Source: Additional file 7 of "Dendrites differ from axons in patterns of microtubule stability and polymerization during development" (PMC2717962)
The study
The authors culture hippocampal neurons from embryonic day 18 rats and compare microtubule stability and polymerization in axons and dendrites at different ages, using immunostaining of fixed cells and live imaging of EB1-GFP.

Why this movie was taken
It is the recording behind the axon example in the figure on direction of polymerization. It shows the distal region of one axon, with the branches and filopodia arising from its shaft, at 3 days in vitro. The neuron was transfected with EB1-GFP (shown in grey), which binds the plus-ends of microtubules while they polymerize; growing ends appear as small bright moving spots ('comets') over dimmer diffuse fluorescence. No drug treatment is mentioned. Single panel, one focal plane, widefield fluorescence, 34.5-36 °C, 16 frames. The paper's recordings used exposures of about 0.5-1 s over roughly 10 s to 2 min; the interval for this movie is not given. No clock or scale bar is visible.

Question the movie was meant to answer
Where along the axon do microtubules polymerize at this age, and in which direction, toward the growth cone (anterograde) or the cell body (retrograde)?

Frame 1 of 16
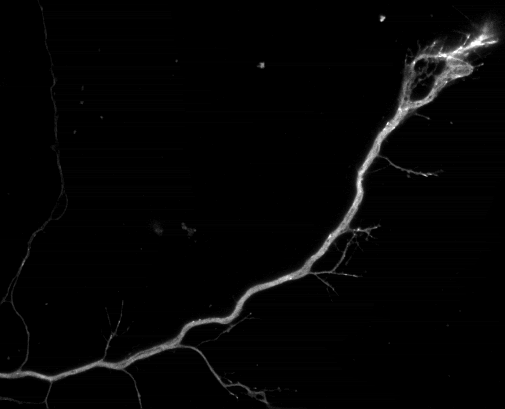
This is the distal axon of a young hippocampal neuron, a long shaft that gives off thin collateral branches and filopodia and ends in a growth cone. Its microtubules carry cargo and support extension. Known work shows that axonal microtubules overwhelmingly point their plus-ends toward the tip, and that many are short and lie staggered along the shaft, so growth need not be confined to the growth cone. EB1-GFP binds the newly added, GTP-like tubulin at a growing plus-end and leaves as that lattice matures. Each comet therefore reports one polymerizing microtubule, while stable or shrinking ones go largely unmarked. The movie asks where these ends grow and whether they head toward the growth cone or the cell body.

The axon looks intact and in an exploratory state: its shaft splays at the growth cone into two arms around a lacy, thin region, with filopodia and a bright leading process beyond. Small bright spots, probably comets, dot the shaft, the growth cone neck and some branches, suggesting polymerization well behind the tip. The diffuse signal is probably mostly unbound EB1-GFP, so it follows neurite thickness; the brightest growth cone areas may be thick or crowded with ends. Direction cannot be read until the spots move.

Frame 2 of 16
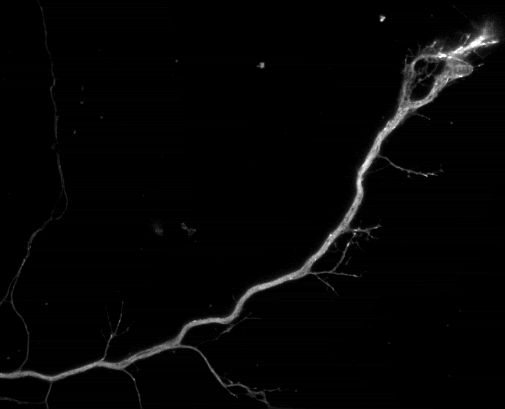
The growing microtubule ends stay largely where they were, with only slight advances, while the axon itself holds its shape. In the neck just behind the growth cone, several bright EB1-GFP spots have dimmed, but most can still be found faintly at or near the same place. A dimmer spot therefore need not mean an end that stopped growing: EB1 binding, focus and noise all vary from one exposure to the next. The clearest steps are distal. A short streak in the growth cone's outer arm and a spot near the end of the unbranched collateral each sit slightly closer to the tip. On the shaft, a spot just proximal to the distal base of the branched collateral makes at most a tiny tipward step, and one step cannot fix direction.

A spot also brightens in the fine twig that climbs from the branched collateral's proximal base toward its distal one, and points persist on a proximal side branch, so ends probably grow there too.

Inside the growth cone, the fine strands between the two arms keep their pattern, and the tip does not advance, so microtubule growth is not visibly tied to elongation over this interval.

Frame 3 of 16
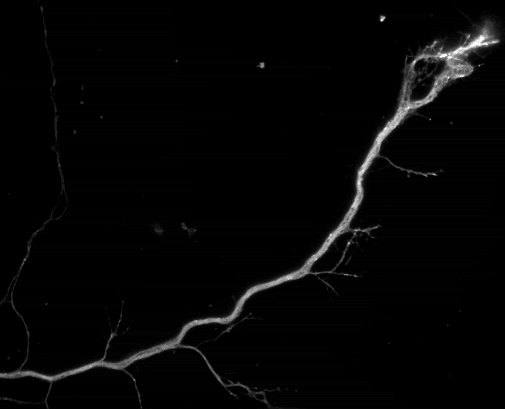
Several growing ends now show a second step in the same sense, mostly toward the tips, while the axon and growth cone hold their shape. The EB1-GFP streak in the outer arm moves tipward again, as does a point on the lower rim of the growth cone's side lobe. Near the end of the unbranched collateral, a spot nears the tip of its twig. In the neck, the point where the two arms diverge brightens slightly farther into the outer arm than before, so it is probably the end that was faint last time. The shaft spot near the branched collateral has shifted only a little, but again tipward.

One spot goes the other way: on the shaft between the branched and unbranched collaterals, it now lies slightly nearer the cell body than at the start. It needs more steps before it can be called retrograde growth.

A point on the filopodium just behind the cone brightens a little farther out than in the first frame, which fits a microtubule end nearing the tip, though its path from the shaft was not seen. The side lobe and the inner strands show no clear change, so visible actin-type remodelling is slight here.

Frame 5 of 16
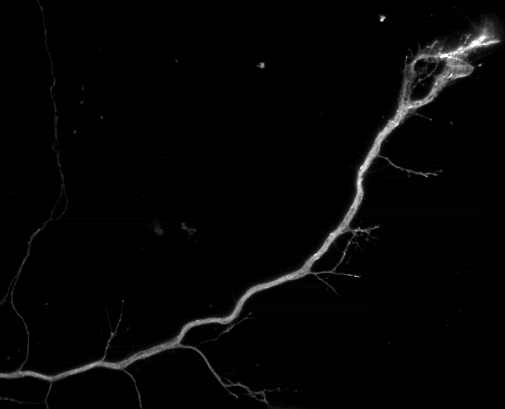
Microtubules keep polymerizing well behind the growth cone, and ends growing in both directions can now be followed. Most head distally. The outer arm's streak keeps edging toward the tip, spots on the shaft beside the branched collateral advance a little, and one near the end of that collateral's long twig closes on the twig's tip. In the neck, an end lights up along one edge and creeps forward as it dims.

Two ends on the distal shaft go the opposite way. At the shaft bend below the unbranched collateral, an EB1-GFP spot strengthens slightly nearer the cell body than its earlier, fainter position. Nearer the branched collateral, the spot that had stepped back does so again. Repeated small steps on one line suggest retrograde growth, meaning microtubules with their plus-ends toward the cell body, a minority orientation also reported in other young axons (4-6% of comets in zebrafish sensory axons, PMC5397401).

The filopodial tip behind the cone dims after its point has edged outward, as expected if an end reached the tip and stopped. The side lobe keeps its outline and brightness.

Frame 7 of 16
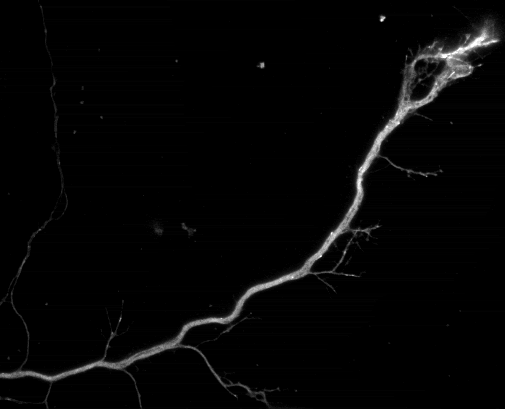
Microtubules keep growing along much of the axon, mostly away from the cell body but with a clear reverse minority on the distal shaft. In the outer arm, the EB1-GFP streak lengthens and advances again, as expected for one continuing end. Beside the branched collateral, an end at the shaft's edge advances, and another is picked up proximal to the collateral. The two reversed ends still creep toward the cell body, one at the bend below the unbranched collateral and one between the collaterals. A third joins them along one edge of the neck, where a spot moves backward over consecutive frames. Their persistence makes chance pairing of separate spots less likely.

On the proximal side branch, two ends grow at once: one creeps from the fork into the shorter twig, and another advances along the longer twig. A spot in the fine climbing twig of the branched collateral also moves away from its base. The bright tip of that collateral's long twig fades after its end arrived there, as if growth stopped, while another end farther back on the twig is active.

Two points appear on the side lobe's rim, possibly ends reaching the cone's margin. The lobe's shape hardly changes and the cone makes no clear advance.

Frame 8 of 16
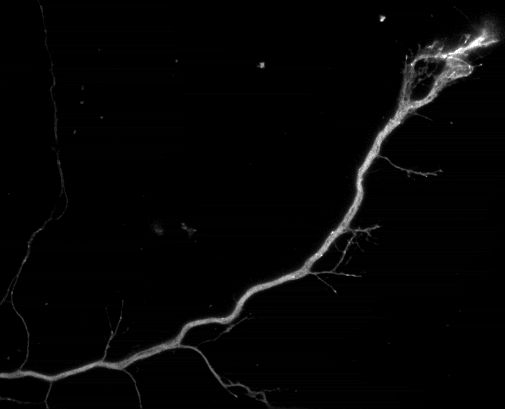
Most growing ends carry on along their established paths, which strengthens the case for a mainly anterograde array. The EB1-GFP streak in the outer arm edges tipward again and is entering the base of the side lobe, and shaft spots near the branched collateral make tiny tipward steps while the axon's branch points stay put. Each step is barely resolvable, but it adds to a line already several frames long.

The retrograde end at the shaft bend below the unbranched collateral fades after a run of small steps toward the cell body, as expected when growth slows and EB1 leaves, though loss of focus would look similar. In the neck, one bright point continues along the edge while the backward-moving spot on the other edge dims.

New sites become active: a point lights up where the inner arm curves toward the leading process, and another near the end of the branched collateral's short twig. On the proximal side branch, the spots beyond the fork in both twigs are dimmer but still present slightly farther out, so growth into the twigs continues.

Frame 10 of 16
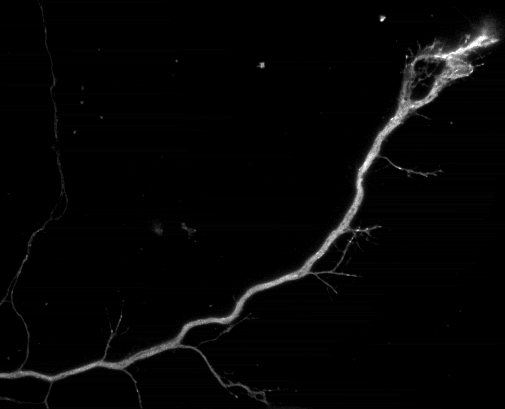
Microtubule growth becomes conspicuous in the side branches, while several shaft ends dim without leaving their paths. The EB1-GFP spots around the branched collateral weaken, most of all the one nearest its distal base, yet those still visible lie a little farther toward the tip. A further faint spot appears on the shaft beside them. On one edge of the neck, a forward-moving and a backward-moving end draw together until they lie almost side by side, showing microtubules of opposite orientation within one short stretch of axon.

The unbranched collateral first lights up near its tip, then that point fades and another appears much nearer the shaft. One end running back would have to move far more than any step seen so far, so two ends are likelier. Two points also brighten in the distal twigs of the branched collateral, and one on the thin branch below the proximal shaft.

On the proximal side branch, the ends in both twigs have crept outward again, which argues against fixed thickenings. In the growth cone, the outer arm's streak now lies inside the side lobe, so a growing microtubule has entered the cone's periphery. The cone does not visibly advance.

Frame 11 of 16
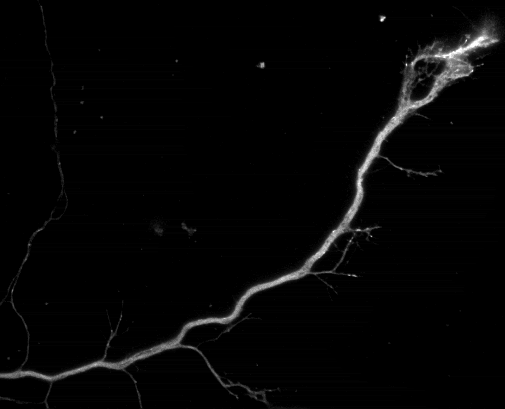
Microtubule ends light up close to the tips of side twigs, so polymerization reaches the outermost parts of the arbor while the axon itself does not lengthen. In the branched collateral, an EB1-GFP streak brightens near the end of the long twig. Its inner part is the end that has been working outward along that twig, and its outer part is probably a second end. A point also appears near the tip of a short twig on the collateral's distal part, with no path yet.

On the unbranched collateral, the point near the shaft dims with at most a slight outward step. In the neck, the two opposed ends have merged into one spot, and the point just inside the outer arm persists where it has slowly advanced from the fork.

The side lobe's corner becomes pointed just as a bright spot that had been sliding along its lower rim arrives there. A growing microtubule may be helping to deform or stabilize that margin, although actin-driven protrusion could do the same. A point brightens at the base of a filopodium on the inner arm, possibly an end entering it.

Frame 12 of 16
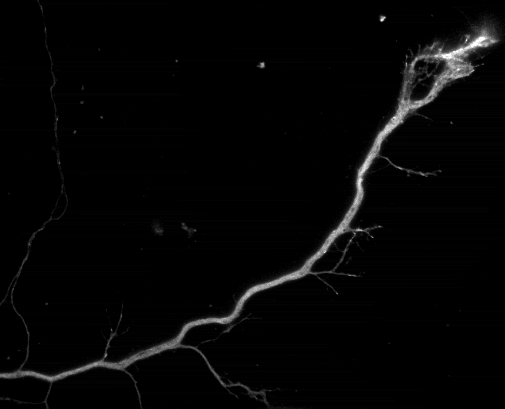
The ends keep growing along the paths already traced, although which of them are bright changes. In the long twig of the branched collateral, the outer part of the EB1-GFP streak disappears, as expected if that end reached the tip and stopped, while the inner end remains. The point in the distal short twig dims only modestly and lies slightly farther out, so outward growth is likely. A neighbouring twig brightens at its own tip, more likely a separate end than one crossing between twigs.

On the shaft beside this collateral, the spot nearest the distal base fades while one farther back, at the shaft's edge, brightens. The second is an end already advancing tipward there, so the pair is not retrograde movement. In the neck, a spot persists on one edge and another brightens across the shaft on a line followed before.

The distinct point inside the side lobe is the leading end of the outer arm's streak, which has advanced through the lobe over many frames. The point in the inner arm's filopodium dims but has moved slightly outward from its base, which supports a microtubule entering that filopodium. The lobe stays pointed where the rim spot sits.

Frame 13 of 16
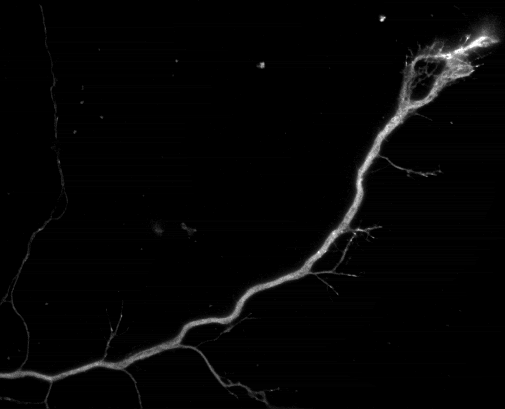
Microtubule ends on the shaft beside the branched collateral become more conspicuous, while the distal twigs fall quieter. The spot near the collateral's distal base brightens again after dimming, so a single dark exposure does not end a growth run. Just proximal to it, an EB1-GFP spot nearer the shaft's midline brightens while the one at the edge remains. Each lies on its own tipward line, so the apparent step across and backward comes from two neighbouring ends and not from a retrograde run.

The bright tips of the branched collateral's distal twigs dim, although the twigs themselves persist, consistent with ends pausing or losing EB1. On the proximal side branch, the end that entered the shorter twig is now bright beyond the fork. In the neck, one spot stays nearly in place, suggesting a slow or paused end.

The side lobe's interior point dims but can still be found slightly farther on, and the lobe's corner remains pointed. A point appears on a filopodium beyond the lobe, closer to the lobe than the earlier one that had moved outward there. The interior end was still well short of it, so this is probably another end or a local thickening. The cone does not visibly advance.

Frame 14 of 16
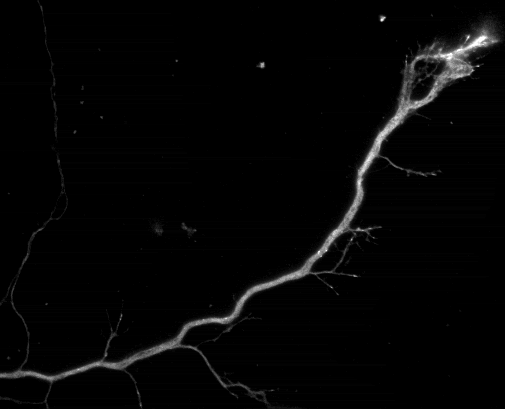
Three separate EB1-GFP spots are bright together on the shaft just proximal to the distal base of the branched collateral, so several microtubules are growing side by side there, far behind the growth cone. The midline spot and the one at the collateral-side edge have both been creeping toward the tip for many frames, and the third, slightly closer to the cell body, has also edged forward. Small steps repeated along separate lines make fixed accumulations unlikely. Microtubules in a bundle can thus have their plus-ends at staggered positions, as expected if the axon's array is renewed along its length.

A short-lived spot at the collateral's distal base fades without a clear successor. On the proximal side branch, the end in the shorter twig dims while the one in the longer twig brightens farther out; these are two ends that were followed separately. Points also stand out on the proximal shaft and at the bend near the middle of the axon, the latter on a distal run already under way. The growth cone neck loses its distinct spots, the side lobe keeps its pointed corner, and the tip does not advance.

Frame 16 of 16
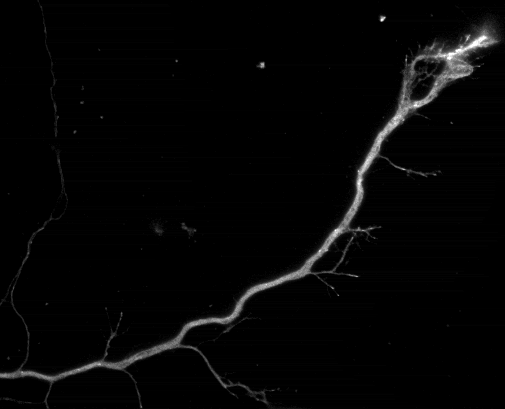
The ends keep advancing to the close, with the balance of brightness shifting again. Beside the branched collateral, the midline and edge spots remain while the third dims; at the distal base, a spot on a line followed from the start brightens again. Where the outer arm leaves the neck, two adjacent EB1-GFP points appear and one fades. The survivor lies on the slow distal run traced from the fork between the arms, so it is a long-lived end, not a brief episode. On the shaft edge below the unbranched collateral, a point reappears farther along the retrograde line seen earlier, possibly the same end. A point partway along the unbranched collateral lies slightly farther out than earlier ones.

The end in the proximal side branch's longer twig reaches its outermost position, and the point in the inner arm's filopodium moves outward. The side lobe loses its pointed corner and rounds up once the spot at that corner has faded. The cone makes no clear advance.

Overall, microtubules polymerize along this axon's shaft, in its neck and growth cone and in its branches. Most growing ends head distally, but a few on the distal shaft and neck run toward the cell body.

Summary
The axon depends on microtubules for transport and support. EB1-GFP marks their plus-ends only while they grow, so each comet reports one polymerizing microtubule. The interval is not given, so times are frame numbers.

From frame 1, growing ends were spread along the shaft, neck, growth cone and branches. Many flickered in brightness but could be followed along one line for most of the movie, so growth was sustained more than it came in brief bouts. A typical end advanced about one and a half shaft widths in 15 frames. The fastest, in the growth cone's outer arm, went about two and a half times as far and entered the side lobe by frame 10. Ends also grew outward in both twigs of the proximal side branch (frames 1-16), in the branched collateral's twigs, and in a filopodium on the inner arm (frames 10-16).

The cone made no clear advance. Its inner strands kept their pattern, and its side lobe held its outline except for a pointed corner in frames 11-15. Polymerization here probably renewed the existing array more than it extended the axon.

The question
The movie answers both parts for this axon. Microtubules polymerized along the shaft, in the neck and growth cone, and in collaterals and twigs.

Direction was mainly anterograde. About 25 ends could be traced distally, among them those on the shaft beside the branched collateral (frames 1-16), in the outer arm (frames 1-16) and in the side branches, where every traceable run pointed toward the tips. Three ends ran toward the cell body: at the bend below the unbranched collateral (clearest in frames 2-8), between the two collaterals (frames 1-11), and along one edge of the neck (frames 5-10). Since all three lay on the distal shaft and neck, the reverse share there is higher than in the whole arbor. A minority like this is plausible: 4-6% of comets were retrograde in zebrafish sensory axons (PMC5397401), and neurites of stage 2 and 3 rat hippocampal neurons contain microtubules of mixed orientation (PMC12718633). Faint ends in the thick shaft could have been missed, so these counts are not exact proportions.

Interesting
1. All three retrograde ends lay between the branched collateral and the growth cone. Wrongly oriented microtubules might arise or persist near the cone at this age. I am fairly sure of the direction, less of the clustering, because three ends in one axon could be chance, and a fine process lying along the shaft could imitate one. Test: map retrograde comet origins in many 3-day axons and again when they are older, with a membrane marker to exclude overlying processes.

2. The side lobe's corner became pointed in frame 11, when a spot sliding along its rim arrived there, and rounded again by frame 16 after the spot faded. A microtubule might locally support the margin. Confidence is low, since this happened once and actin was not labelled. Test: image EB1 with an actin marker and ask whether protrusions follow comet arrival more than chance.

3. The proximal side branch's longer twig faded beyond its growing end and looks shorter at frame 16 than at frame 1, although that end advanced through it all along. Microtubule entry may not by itself stabilize a twig. Confidence is low, since a thin tip could have left focus. Test: follow EB1 with a membrane marker and relate entry to twig survival.

